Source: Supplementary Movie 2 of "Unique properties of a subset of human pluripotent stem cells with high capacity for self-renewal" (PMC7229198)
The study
The authors use flow cytometry to sort cultured human pluripotent stem cells by how strongly they carry the surface markers GCTM-2 and CD9, with or without EPCAM, and compare the properties of the sorted subpopulations.

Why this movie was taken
It follows cells after sorting as small aggregates (chiefly doublets), a method meant to keep cell-cell contacts. This movie shows the subpopulation with intermediate levels of both markers (GCTM-2mid CD9mid); a companion movie shows the high-marker subpopulation. For these assays cells were plated on Matrigel in mTeSR1 medium. Single panel, grey phase contrast, no fluorescent marker. The caption gives 1-24 h post-plating and the methods one image every 15 min; 61 frames at that interval would cover only about 15 h, so the exact frame timing is unsure. No clock is printed. Scale bar 100 µm. The cell line is not stated for this movie (WA09 is likely).

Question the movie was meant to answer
What do the plated cells of this subpopulation do over time, in attachment, movement, division and persistence?

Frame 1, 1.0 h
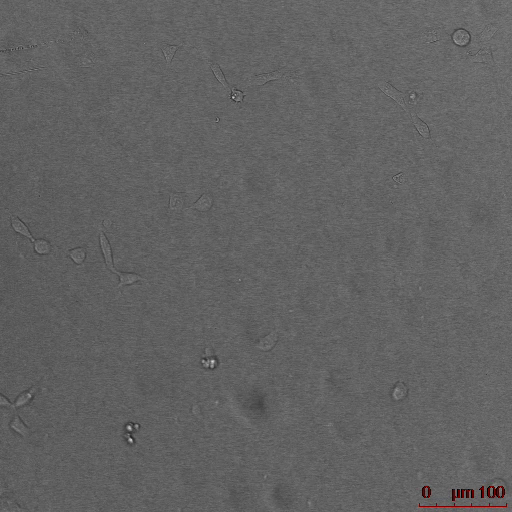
Human pluripotent stem cells are epithelial cells that survive best in contact with neighbours. E-cadherin joins them to one another, and integrins grip the laminin-rich Matrigel, while mTeSR1 supplies FGF2 and TGF-β-family signals that support self-renewal. In other work, losing cell contacts drives Rho/ROCK-dependent actomyosin contraction, blebbing and death, which is why sorting doublets could matter. GCTM-2 recognises a surface proteoglycan and CD9 is a tetraspanin; both decline as cells leave the pluripotent state, so intermediate levels probably mark cells further along that gradient. The movie asks whether these cells stay together, migrate, divide or die.

Most cells have already attached and begun to polarise: they lie flat and low in contrast, with spindle or triangular bodies and tapering processes, so integrin adhesion and actin-driven protrusion are under way. Several remain paired, yet they touch through narrow tips or thin bridges rather than a broad junction, suggesting they are pulling apart while still linked, or reaching toward each other; one frame cannot say which. A smooth round cell may be unspread or in mitosis. Clusters of small refractile bodies are probably dead-cell fragments, and one rough, granular cell touching a spread neighbour may be blebbing or dying.

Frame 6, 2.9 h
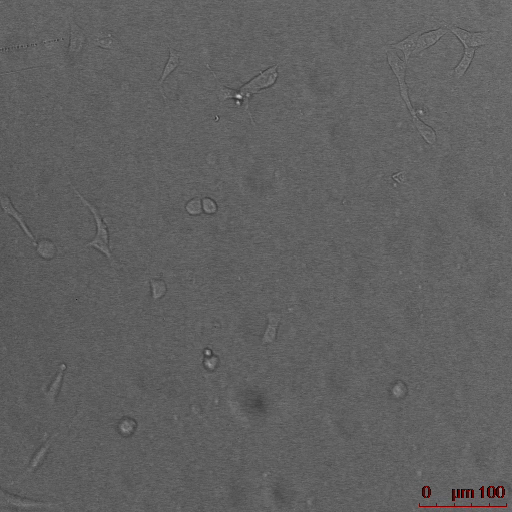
These cells are highly motile, and they now lose and rebuild contacts within tens of minutes, probably by cycles of actin protrusion, integrin grip and myosin-driven rear retraction. One spindle cell lets go of its original partner, meets a formerly solitary neighbour, and a thin process briefly bridges to the tethered pair beyond before withdrawing; the abandoned partner stays alone. The trio near the edge breaks up into separate spindle cells. Contact also draws cells together: two cells joined by a thin process close the gap and end as a rounded doublet. They were separate beforehand, so this is not a division, and cadherin adhesion is a likely cause. Elsewhere, migrating cells link into a chain.

The smooth round cell most likely completes mitosis. Between 1.0 and 1.4 h the sphere, about 20 µm across, gives way to two smaller cells on either side of its old position, and the group there rises from four cells to five; cleavage itself falls between frames. The two products spread at once and join different neighbours. One refractile cluster gradually becomes a single smooth round body, and the other also consolidates. My "dead-cell fragments" reading is therefore less secure: these may be blebbing cells recovering, or dying cells swelling.

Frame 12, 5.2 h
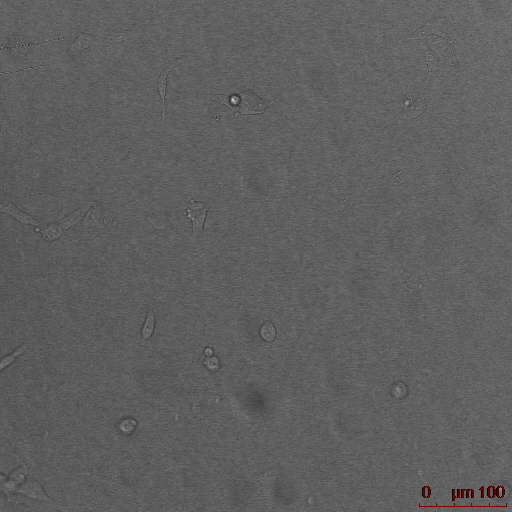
The cells now gather more than they scatter: spindle cells pull themselves into small groups, probably as actin protrusions find neighbours and cadherin contacts hold while actomyosin tension shortens the links. The arc of cells near the upper edge draws in and flattens into a compact group. The two joined cells that lost their bridge to the tethered pair turn back and meet it, making a chain of about four cells, and migrating cells collect in the lower corner. Another cell stays alone, crawling roughly 40 µm.

Contact does not guarantee stability. The rounded doublet stays compact until about 4.1 h, then blebs abruptly; afterwards a thin sheet spreads beside persistent blebs, and no separate corpse is left, so this mass may hold one cell or both. The spindle cells flanking the refractile material pull in beside it by 3.7-4.1 h and bleb at the same time as the doublet, then lie flat again next to a round refractile body. Blebbing here is therefore not always lethal; the synchrony suggests a shared disturbance, although a focus shift sharpens its appearance. Partial death in either group remains possible.

The consolidated round bodies still neither spread nor move, which favours dead or dying cells over recovery. I see no clear division.

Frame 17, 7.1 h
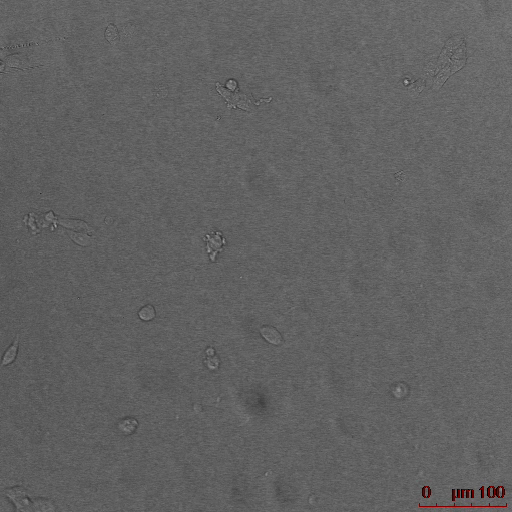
Actomyosin contractility now dominates in several cells, which swing between spreading and blebbing, while others stay smooth. Blebs form when cortical tension drives cytoplasm out where membrane separates from cortex; excess Rho/ROCK activity is the likely driver. In freshly plated human embryonic stem cells, such dynamic blebbing precedes caspase activation and differs from apoptotic blebbing [PMC6414319]. The mass left from the former doublet rounds and blebs by 5.6 h, partly smooths, then blebs again, yet it shifts about 40 µm overall and trails a tail. That is unstable contractility rather than completed death, though its fate is open.

Contact does not protect everyone: the linked chain shortens, blebs appear at its junction around 6.8 h, and by 7.1 h two blebbing cells sit beside two smooth ones. The cells beside the refractile round body stay spread until 6.8 h, then collapse into a ragged, blebbing shape with a beaded process. These staggered onsets weaken my shared-disturbance idea. The group near the upper edge instead draws into a compact, elongated, unblebbed cluster.

One spindle cell rounds smoothly, through retraction or mitotic entry; no division is visible. The isolated round bodies remain stationary.

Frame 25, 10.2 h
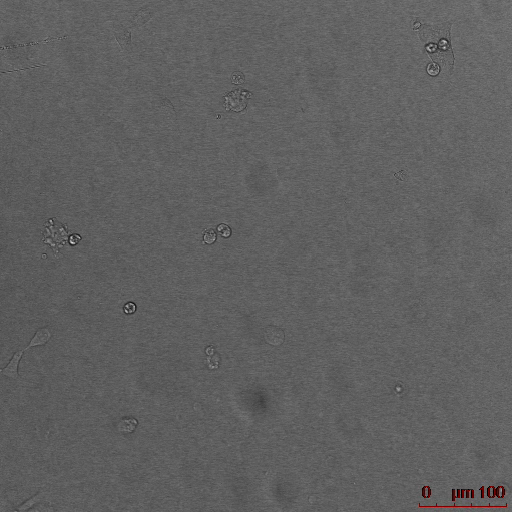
Death now overtakes much of the population, and its steps look apoptotic: in apoptosis, caspase-cleaved ROCK1 drives forceful contraction and blebbing [PMC8087448], which is probably what breaks cells into condensed fragments here. The former doublet's mass takes a less direct route. It smooths into a sphere about 20 µm across at 7.5 h, and by 7.9 h is two similar round bodies in contact, the long axis growing from about 25 to 35 µm. That symmetric split looks like division, although the doublet's two cells separating again would look similar. Neither product spreads: one is in bright, refractile lobes by 8.3 h, the other turns angular by 8.7 h, and both settle as granular round bodies. Those bodies probably swell as membranes fail, which strengthens the dead-cell reading of the earlier consolidating clusters.

The smoothly rounded cell was not dividing: it re-elongates, blebs around 9.0 h and is one shrunken body by 9.8 h. Contact does not prevent death. The chain contracts into one mass, smooths at 8.7 h, blebs again and gains a dense body; the compact upper cluster produces several, although a flat, apparently living cell remains beneath them.

Some cells persist. Two spindle cells now touch at their tips near the edge; the second comes into view at the end of the first one's tail from 8.3 h, so arrival is likelier than division. Thin spread cells remain near the top.

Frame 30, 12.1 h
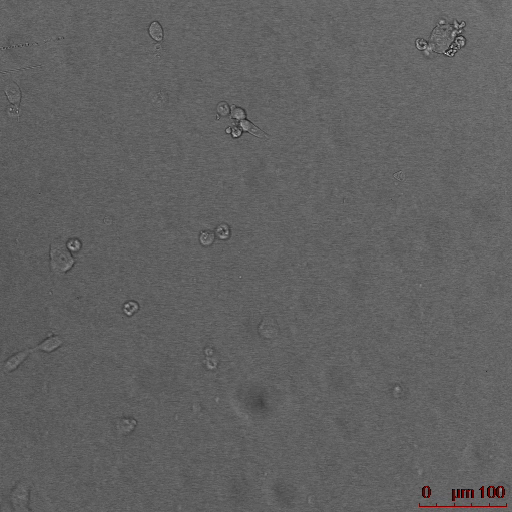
Blebbing proves reversible in some of the cells that looked closest to death, so the contraction was not committed apoptosis in all of them. The contracted chain with its dense body smooths to an oval by 11.0 h, blebs again at 11.3-11.7 h, then lies flat with an angular outline by 12.1 h. My earlier note counted this mass too readily among the deaths: at least one cell survives, probably because cortical tension fell enough for integrin adhesion and actin protrusion to resume.

The blebbing mass beside the other round body also smooths, then resolves into two bodies, one with a tapering process. More than one cell drew in there by 4.1 h, so overlapping cells separating explains this more simply than division. Bright fragments collect beside them, so part of the group is probably dying.

The flat survivor of the upper cluster goes the other way, retracting and blebbing by 12.1 h. The spindle pair near the edge stays tip-linked as it reorients. The isolated granular bodies, including the two from the former doublet, show no recovery, supporting death.

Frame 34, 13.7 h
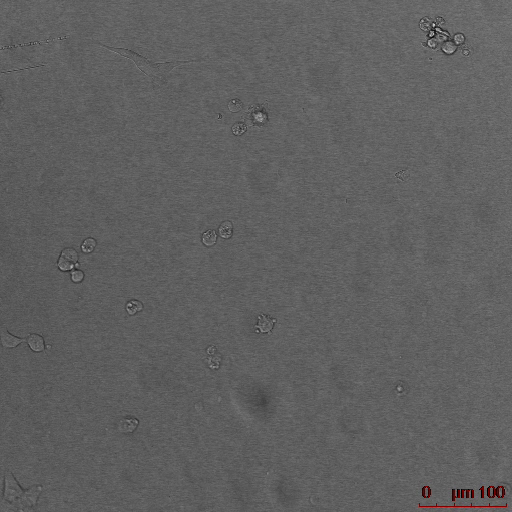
Contractility swings back and forth in some cells, while in others it now ends in breakup. The mass derived from the chain blebs at 12.5 h, smooths by 12.9 h, blebs again at 13.3 h and is a smooth, lobed body by 13.7 h. A solitary cell in the lower half also goes from round to blebbing, spread and blebbing again. Such repetition probably reflects Rho/ROCK-driven cortical tension rising and relaxing, so a single blebbing frame cannot predict death.

The two smooth bodies beside the other round bodies flatten together, bleb broadly by 12.9 h, and leave scattered lobes, then a condensed core ringed by small blebs. That favours apoptosis, although the recoveries elsewhere leave it open. The upper cluster's flat survivor likewise gives way to round bodies and dense fragments.

Near the top, by contrast, the oval cell and a faint neighbour meet around 12.9 h; thin, well-spread cytoplasm with processes spanning about 110 µm follows, so integrin adhesion still prevails there, though I cannot count the cells. The spindle pair remains linked, one partner rounding.

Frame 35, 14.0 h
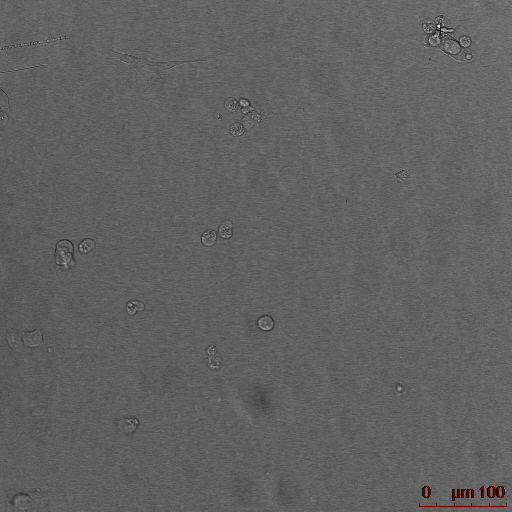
The surviving cells switch quickly between contraction and adhesion, while one group goes on breaking up. The solitary blebbing cell in the lower half becomes a smooth sphere, so its blebs have been reabsorbed, probably as the cortex re-forms beneath the membrane; it has not re-spread. The spindle pair near the edge flattens and now abuts along a broader side, consistent with integrin spreading and a wider cadherin contact. In the lower corner, the spread cells give way to a rounded body, showing the reverse transition.

The condensed core with its ring of blebs separates into compact refractile lobes, which strengthens the apoptosis reading for that part. A faint, smooth-edged patch with small blebs stays beside them, so one cell there may not have finished. The chain-derived mass becomes elongated and two-lobed, and its attached small round body is no longer distinct; it was drawn in or overlaps the mass.

In the upper cluster, thin cytoplasm with a taut edge now surrounds an oval body, so my earlier note probably wrote off that survivor too soon. The widely spread cytoplasm near the top persists, and I see no clear division.

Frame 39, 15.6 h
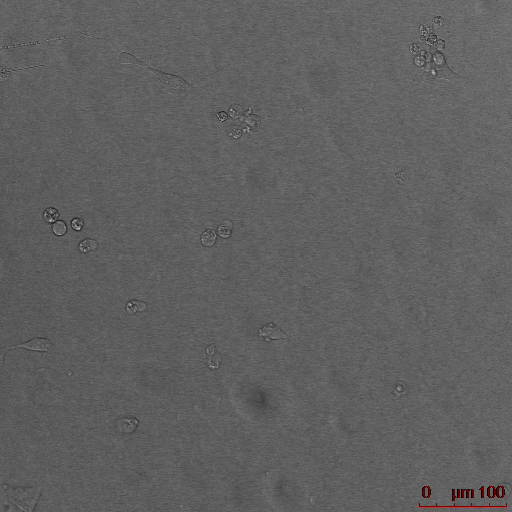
A cell now divides, and because it has been alone this is the clearest division so far. The solitary cell in the lower half stays a smooth sphere about 20 µm across through 14.4 h, then becomes two touching round daughters of similar size by 14.8 h. That speed and symmetry fit spindle separation followed by actomyosin-ring cleavage, so the sphere was probably rounding for mitosis, not only reabsorbing blebs. The daughters elongate while joined at 15.2 h, then form a ragged, tapered, blebbing patch by 15.6 h; re-spreading has begun, but I cannot count the cells or judge survival.

The chain-derived mass meets a different end: it smooths to an oval, contracts, breaks raggedly by 15.2 h and leaves two granular bodies and one smooth sphere. Apoptosis is likely for most of it, though the sphere may be alive. The faint patch left by the condensed core is a broad blebbing mass again by 14.8 h, so at least one cell there had not finished breaking up.

Adhesion strengthens elsewhere. The lower-corner cell re-flattens, the upper cluster's survivor pulls out a pointed edge among fragments, and the top cytoplasm resolves into two elongated bodies linked by a thin process, probably two migrating cells.

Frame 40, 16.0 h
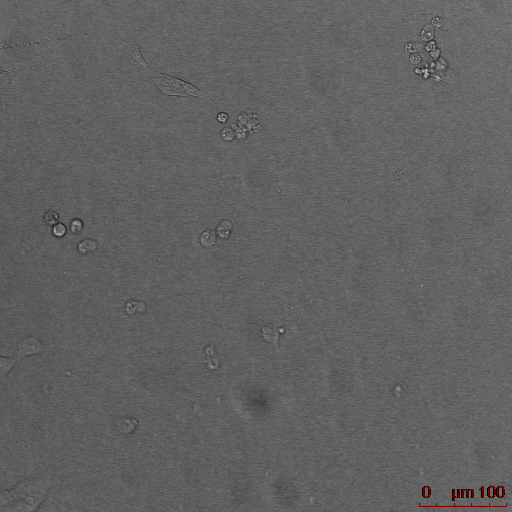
Surviving cells are still re-spreading and crawling, with integrin grip holding where cortical tension relaxes. Near the top, the long cytoplasm pulls in its far rear and its forward filament, shortening into a striated spindle with a forked tail, as expected if myosin-driven retraction follows protrusion. My "two migrating cells" reading is now less secure, because one cell with a swollen tail, or two overlapping cells, would fit.

The patch left by the division loses most of its ragged blebs, flattens and extends a single process beside a small bright body. At least one daughter has probably re-spread; I cannot identify the second. At the edge, the spindle cell broadens and meets a flat neighbour, and the lower-corner cytoplasm stays spread.

The upper cluster's survivor instead draws back to thin points among bright fragments, so its recovery looks doubtful. Beneath the migrating cell, ragged remnants become a cluster of rounded lobes, suggesting continued blebbing or apoptotic breakup. The chain's smooth sphere remains unspread; its brighter look may partly reflect focus.

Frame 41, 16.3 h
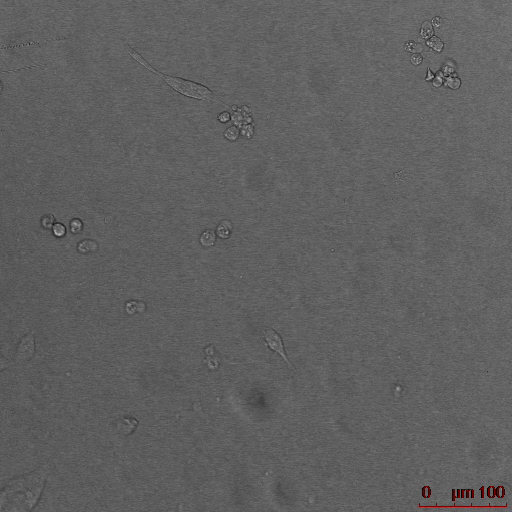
Adhesion and contraction pull two survivors in opposite directions. The cell left from the division has re-polarised within one interval: its flattened patch is now a spindle about 60 µm long with a tapering process, so integrin grip and protrusion have overcome its earlier blebbing. That confirms at least one viable product, but I still cannot identify the second daughter.

Near the top, the migrating cell narrows and stretches to roughly 140 µm as its body advances and its rear process lengthens, so traction at the front currently outpaces rear release. Its leading tip reaches the lobed remnants, which also shift and regroup toward it; it may be tugging on them.

The upper cluster's survivor loses its thin points and rounds into several bleb-like lobes beside a dense angular body. Actomyosin contraction is likely and apoptosis probable, though earlier recoveries make one frame inconclusive. The lower-corner cell stays spread, while the chain's sphere remains unspread.

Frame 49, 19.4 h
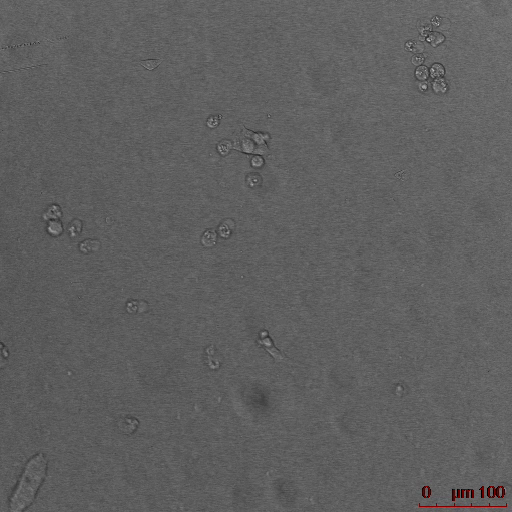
The migrating cell near the top now probably leaves its rear behind and pulls into the lobed cluster. Its long tether persists at 16.7 h; by 17.5 h only a small spindle remains on that path, beside a much larger blebbing mass. The spindle may be a torn-off cytoplasmic fragment or a small cell, and its shape changes through 19.4 h suggest it retains active actin. I cannot tell whether the mass is the migrant, a reviving cluster cell or both, so I leaned too far toward apoptosis there. It flattens into a taut polygon, rounds to about 30 µm by 19.0 h, then spreads as an angular, lobed form; division is possible but unproven.

The division product blebs repeatedly, then regains a process. The chain's sphere blebs at 17.5 h and smooths by 17.9 h, so it is probably alive. The upper survivor resolves into granular round bodies, supporting death. The edge cell gives way to a small rounded body, while the lower-corner cell elongates, still adherent.

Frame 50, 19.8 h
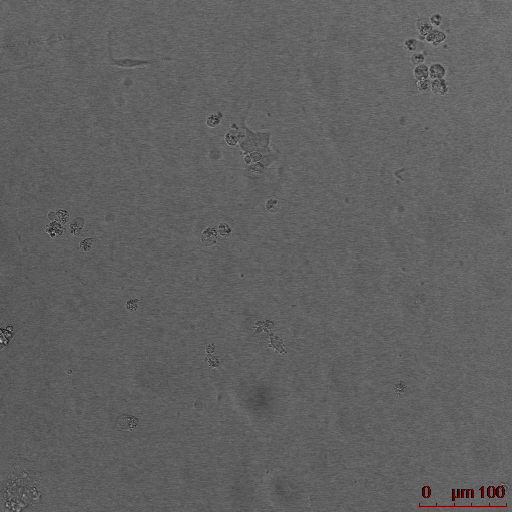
Contraction and adhesion again pull the survivors apart. In the lower corner, the long, smooth adherent cell collapses into a broad patch of blebs and granules; sudden Rho/ROCK-driven tension is likely, but I cannot yet tell a reversible episode from breakup. The division product also loses its spindle shape and becomes two ragged, lobed patches, either one fragmenting cell or two blebbing neighbours. The chain's smooth sphere is no longer distinct among coarse, granular bodies, so its survival is doubtful again, although a focus shift exaggerates their texture.

By contrast, the small spindle near the top roughly doubles in length to about 45 µm and extends a thin, bent process. Such growth favours a small living cell over a torn-off fragment. The angular cell in the cluster spreads thinner, with taut edges, and a granular body beside it shifts closer, perhaps pulled. A round body below is probably the one now displaced by about 35 µm, suggesting weak attachment.

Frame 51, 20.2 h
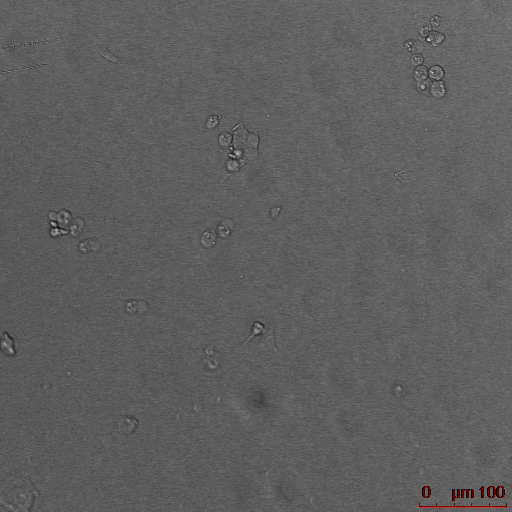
Adhesion regains ground in the survivors. The division product's two ragged patches become a compact, bright body with a tapering process beside a thin, taut-edged sheet, so two neighbouring cells, possibly the daughters, now fit better than one fragmenting cell. The lower-corner cell also loses most of its coarse blebs and lies flatter with a faint border, which suggests its collapse was reversible. Cortical tension has probably fallen enough for integrin grip to resume, although a focus shift smooths even the stationary dead bodies and exaggerates the recovery.

The small spindle near the top advances about 25 µm toward its bent process and shortens, trailing a thin fibre. That is protrusion followed by myosin-driven rear retraction, and it strengthens the case for a living cell. In the cluster, the angular cell shifts roughly 10-15 µm with concave edges under tension, and the round bodies beside it move the same way, so it is probably dragging them; two smooth domes within its outline suggest two overlapping cells.

The chain's former sphere fares worse: it has broken into bright, angular lobes, which favours apoptotic contraction. Most isolated granular bodies stay put. I see no new division.

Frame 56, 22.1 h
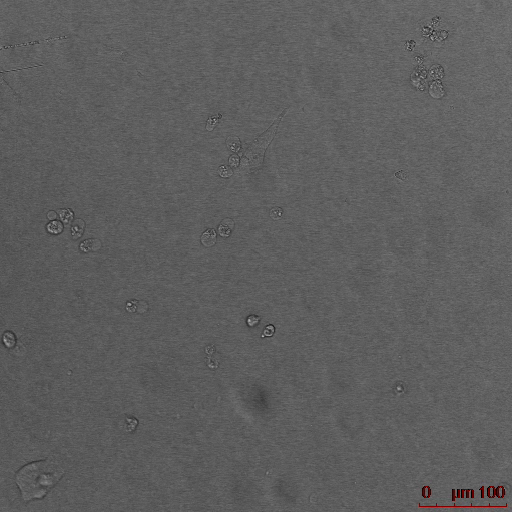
Contraction now wins in the division product, while adhesion wins in its neighbours. The two cells lose their process and taut sheet by 20.6 h; one becomes a smooth round body and the other blebs, breaks into irregular lobes around 21.7 h, then condenses. By 22.1 h they are two separate, unspread bodies of about 15 µm. Two cells, possibly the daughters, remain the best reading, and apoptosis is likely at least in the second, though earlier recoveries keep this open.

The angular cell in the cluster instead polarises, extending a pointed front by 20.9 h and becoming a spindle. With a thin process at its opposite end it spans about 120 µm at 21.7 h, then roughly 85 µm once that process withdraws, probably through actin protrusion on stable integrin grip followed by retraction. Round bodies stay along its flank. The lower-corner cell spreads by 20.6 h, draws up into a dome at 21.3-21.7 h and is a taut-edged polygon again at 22.1 h, so its contractions remain reversible. At the near edge, a new spindle cell with a long leading process crawls into the field from 20.9 h, and lower down a flat cell spreads beside a refractile body.

The lobes of the left-hand cluster round up by 20.9 h but the resulting granular body does not spread, so its viability is unclear. The small spindle fades, perhaps thinning or losing focus. I see no new division.

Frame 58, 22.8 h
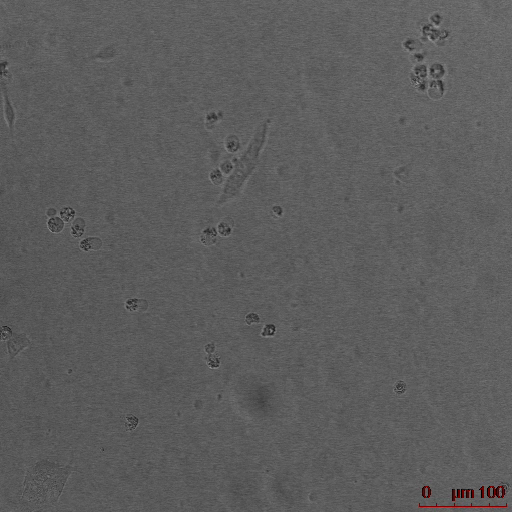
The most active survivor reverses its polarity. The spindle beside the cluster pulls in its pointed front by about 25 µm and extends its opposite end, becoming a slimmer cell about 110 µm long. Probably the old leading edge lost grip and myosin retracted it while actin protrusion and new integrin adhesions built up at the former rear. Two of the neighbouring round bodies shift about 10 µm the same way while a third stays put, so the cell is probably pushing or dragging weakly attached bodies.

At the near edge, the spindle cell that had already entered the field crawls on by about 15 µm, and a granular body now lies at its rear. Below it, the flat cell beside the displaced round body broadens into an angular outline and stays spread. The lower-corner cell stays thin and taut-edged, so its latest adhesion is holding.

The two products of the division remain unspread and stationary, strengthening the case for death; their darker granularity is mostly a focus change. A faint spindle near the top may be the small cell I thought was fading. I see no new division.

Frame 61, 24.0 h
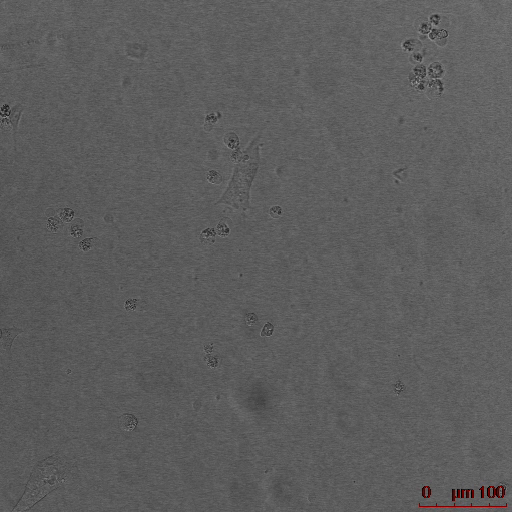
The few survivors keep migrating and remodelling their adhesions, while the dead-looking majority stays inert. The central spindle withdraws its upper tip, shortens from about 110 to 85 µm and broadens at the opposite end into a two-cornered front with concave edges. This continues its reversed polarity, probably with actin protrusion at the new front and myosin retraction behind. One neighbouring round body shifts roughly 15 µm onto its upper part, probably dragged, while the lower one stays put.

The lower-corner polygon polarises into a taut, tapered cell. At the near edge, the spindle becomes a short triangular cell beside a granular body that travels about 45 µm with it, suggesting attachment. The faint cell near the top moves about 35 µm and becomes angular, so my "fading" reading was wrong if this is the same small cell.

Elsewhere, granular bodies, including the division products, neither spread nor move, favouring death. I see no new division: motility persists without colony growth.

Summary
Pluripotent stem cells balance integrin adhesion and actin protrusion against Rho/ROCK-driven cortical contraction, with cadherin contacts thought to restrain the latter. Here the balance tips toward contraction in most cells. At 1.0 h roughly twenty cells lie attached and spread, several tip-linked. Through about 5 h they crawl, break and rebuild contacts, and draw into small groups. Blebbing starts abruptly after 4.1 h in the doublet and spreads by 7.1 h, in paired and grouped cells as well as single ones. From 8.3 h onward blebbing cells break into lobes that settle as stationary granular bodies, probably apoptotic, although the chain-derived mass re-spread at 12.1 h before breaking up by 15.2 h. One round cell probably divides by 1.4 h, and one solitary cell clearly divides at about 14.8 h; the latter's likely products bleb, re-spread, then round up by 22.1 h. At 24.0 h only four or five spread cells remain, some having crawled in from the edge, among many granular bodies. These survivors still polarise and crawl, but no colony has formed.

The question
The movie answers partly. Attachment is early but often temporary: most cells are spread at 1.0 h, few at 10.2 h or later. Movement is clear throughout, from partner exchange before 2.9 h to the polarity reversal at 22.8-24.0 h. Division is rare: one likely at 1.0-1.4 h, one clear at 14.4-14.8 h, and a symmetric split at 7.9 h that could be a division or the doublet's two cells separating. The products of the last two end as unspread bodies; in other work at low density, most first divisions of normal human embryonic stem cells also lost both daughters [PMC4110749]. Persistence is poor, as the granular bodies at 15.6, 19.8 and 24.0 h show. Exact survival is uncertain because cells enter and leave the field, fragments mimic cells, and no death marker is present. The companion field of high-marker cells follows a similar broad course, with linked cells contracting, blebbing and dwindling to about three spread bodies, so these two fields cannot tie the behaviour to intermediate GCTM-2/CD9 or exclude sorting or light damage. The frame timing is also unsure.

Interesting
Blebbing is reversible for hours: the lower-corner cell collapses at 19.8 h and is a polarised, adherent cell by 24.0 h. Contraction may therefore precede a later, separate commitment to death, as in freshly plated human embryonic stem cells, where dynamic blebbing comes before caspase activation [PMC6414319]. I am confident of the reversals, less so of the mechanism. Live caspase-3 and myosin reporters, with and without ROCK inhibitor or added laminin, would test it.

Contact did not reliably protect: the doublet, chain and upper cluster all blebbed or fragmented. Their junctions may have been weak, or neighbours may have transmitted tension. I am moderately sure of the pattern, but the sample is small. Imaging E-cadherin and comparing many singles and doublets would test it.

The late survivors look larger and flatter than most cells at 1.0 h; the central one is about 85 µm long at 24.0 h. This could reflect free space, merging or overlapping cells, or early differentiation. I am confident of the size, and unsure of its meaning. Nuclear labelling and tracking, followed by OCT4, NANOG and lineage-marker staining, would separate these.

